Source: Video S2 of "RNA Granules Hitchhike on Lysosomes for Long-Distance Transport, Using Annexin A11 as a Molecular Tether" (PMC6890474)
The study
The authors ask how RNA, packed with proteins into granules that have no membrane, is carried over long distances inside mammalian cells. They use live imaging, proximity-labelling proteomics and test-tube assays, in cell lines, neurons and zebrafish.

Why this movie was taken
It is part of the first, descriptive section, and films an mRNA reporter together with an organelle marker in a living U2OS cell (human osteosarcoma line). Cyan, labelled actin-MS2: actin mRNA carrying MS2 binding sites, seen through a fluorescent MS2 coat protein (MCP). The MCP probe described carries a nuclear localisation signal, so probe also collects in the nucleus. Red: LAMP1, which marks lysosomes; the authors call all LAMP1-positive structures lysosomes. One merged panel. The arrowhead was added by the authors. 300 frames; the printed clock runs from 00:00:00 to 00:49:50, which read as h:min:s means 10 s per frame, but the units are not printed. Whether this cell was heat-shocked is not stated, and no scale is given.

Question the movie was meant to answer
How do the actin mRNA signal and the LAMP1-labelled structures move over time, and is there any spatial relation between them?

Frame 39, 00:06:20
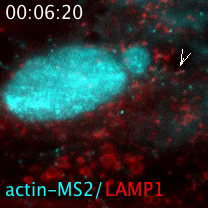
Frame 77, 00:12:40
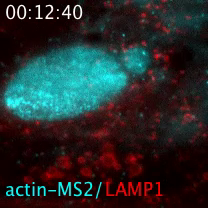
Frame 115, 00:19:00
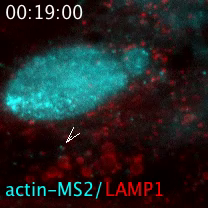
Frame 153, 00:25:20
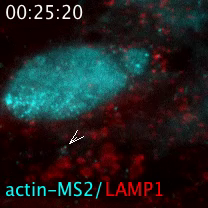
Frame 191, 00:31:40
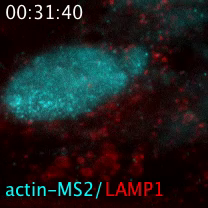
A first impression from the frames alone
A polarised nuclear zone of mobile actin-reporter granules, with no LAMP1 spots inside it. Seen: MCP is granular along one tip and the lower margin for most of the movie, while the rest of the nucleus is fairly smooth. The spots change between sampled frames but the zone stays. The clear LAMP1 spots within the nuclear outline lie in the smooth part. Inference: if the granules were only cytoplasmic mRNPs lying over or under the nucleus, some lysosomes would be expected there too, so their absence mildly favours nuclear mRNPs in a confined region. Possible causes are a territory near reporter integration sites, a chromatin compartment that retains mRNPs, or a tilted nucleus in which only this part is cut at a revealing depth. Early saturation hides the onset.

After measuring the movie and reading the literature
Reporter-RNA probe specks crowd one nuclear end
In the one human cell filmed (1 of 1), bright specks of a probe for a reporter RNA stay crowded at one end and the lower side of the nucleus for about 40 minutes; they are much denser than specks in the nearby cytoplasm, but what they contain and why they gather there was not tested.

What is missing comes first. This is one nucleus in one movie. There is no z-stack, DNA marker, probe-only control or second cell, so neither the cause of the granular zone nor the RNA content of its particles is tested.

The zone itself is real. From frame 61, when clipping has fallen to 6% of zone pixels, the lower-left end has the highest spot density of six nuclear regions in 230 of 240 frames: 13 spots per 1000 pixels against 3-4 in the less granular regions, 8 in the lower-middle strip and under 1 in the centre. At equal brightness the centre has almost none. Injected spots are harder to recover in the zone (63%) than in the centre (92%), so crowding hides some. Its map persists, with window correlations of 0.93-0.97.

Several measurements limit the claim. The zone is graded. At the lowest threshold its excess shrinks and it leads in 188 of 240 frames. The small nuclear body is comparably granular. Spots are replaced or move within about 100 s, but equally so in the upper-left nucleus, so special mobility, or special slowness, is not shown.

The reader's lysosome argument fails. All 8 clear red spots lie outside the zone, but at 17% of the area this happens by chance with probability 0.22, and dim spots would be missed. A better argument comes from the cytoplasm. Just outside the lower-left margin, spots are about 80 times sparser than in the zone early and sparser still later. At the lower right the gap is only 8-fold early, rising to about 50-fold. This makes cytoplasmic granules above or below the nucleus unlikely, though not a packed envelope fold.

I favour nuclear reporter-bound particles. Their contrast resembles that of cytoplasmic spots, and a nuclear-signal MCP kept an MS2-tagged RNA as nuclear puncta in another system (PMC9207383). Why they gather is speculation. The nearest opened result is a roughly 0.3 um slow zone around genes (PMC10997330); no dominant transcription focus was identified here. A sloping nucleus remains the main rival: edge widths do not single out the granular edge, but the top edge is softer, so the test is undecided.

Figs 1, S1, 6, S6, 7 and S7 and the supplement show actin-MS2 only in axons; I found no mention of nuclear granules. None of the three other movies opened shows an MCP nucleus. The result is a confirmed observation, a partly supported interpretation and modest interest.

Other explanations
1) Tilted nucleus or oblique section (0.3). Needed test: z-stack, not available. Partial test: 80-20% edge width in frames 61-180 is lower-left 7.9 px, bottom 8.5, lower-right 7.7, upper-left 6.7, top 10.8; frames 181-300 are similar. The granular edge is not distinct from the non-granular lower-right edge, which gives the rival no specific support. But the softer top edge and the graded spot density allow a sloping nucleus. The zone is brighter than the upper nucleus (mean 120-132 against 94-108), weak evidence against a grazing cut there. Not excluded.
2) Probe texture without MS2 RNA: MCP aggregates or chromatin texture (0.25). Needed test: MCP-only cells, none found in the paper. For: the small body is equally granular; turnover is the same elsewhere. Against: no puncta without MS2 loops in PMC9207383, a different system.
3) Cytoplasmic mRNPs over or under the nucleus, or in an envelope groove (0.1-0.15). Against: density gap. For: the gap is only 8-fold against early lower-right cytoplasm, and a packed fold is not excluded. LAMP1 absence adds nothing.
4) Noise, codec or Airyscan processing alone (under 0.05). Against: equal-brightness control, keyframe-crossing persistence.
5) Photodamage or onset during filming: untestable because of early clipping; at least part of the apparent rise is unmasking as the nuclear mean falls from 205 to 77.

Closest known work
Nearest, PMC10997330 (opened, passages): RNA clouds in a slow-moving zone around genes. Same: nuclear RNA concentrated regionally. Differs: about 0.3 um at one locus; here many separate particles over 17% of the sampled interior, with no slower turnover shown.
PMC9207383 (opened, passages): NLS-MCP-GFP gives nuclear puncta of an MS2-tagged viral RNA and seems to prevent its exit; no puncta without MS2. Same: nuclear MCP-NLS puncta. Differs: viral RNA, other cells, no one-ended zone in passages read.
PMC9537521 (opened, passages): mostly nuclear MS2-tagged dystrophin reporter mRNAs, analysed singly by FISH/STED. Same: many nuclear MS2 mRNPs. Differs: compaction study; no one-ended zone in passages read.
PMC8175569 (not opened; abstract): intron-retained RNAs kept in the nucleus.
Left as new: only the one-ended, persistent distribution in one nucleus.

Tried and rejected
First zone map mixed the small body and nuclear edge into the mask; redone with the body removed and a 7-px inset. Ordinary lag-1 correlation could be codec-made; restricted to keyframe crossings, where some correlation remains even in the centre (0.24). LAMP1 exclusion rejected as evidence. Zone-specific mobility rejected: turnover is similar upper-left. Rising granularity as biological onset rejected as unprovable. Two edge-width attempts failed for coding reasons (NaN in a check, crash); the working version did not decide the tilt question. My earlier '100 times sparser' cytoplasm claim is narrowed: it holds for the lower-left margin only. Physical sizes and speeds not given: no scale.

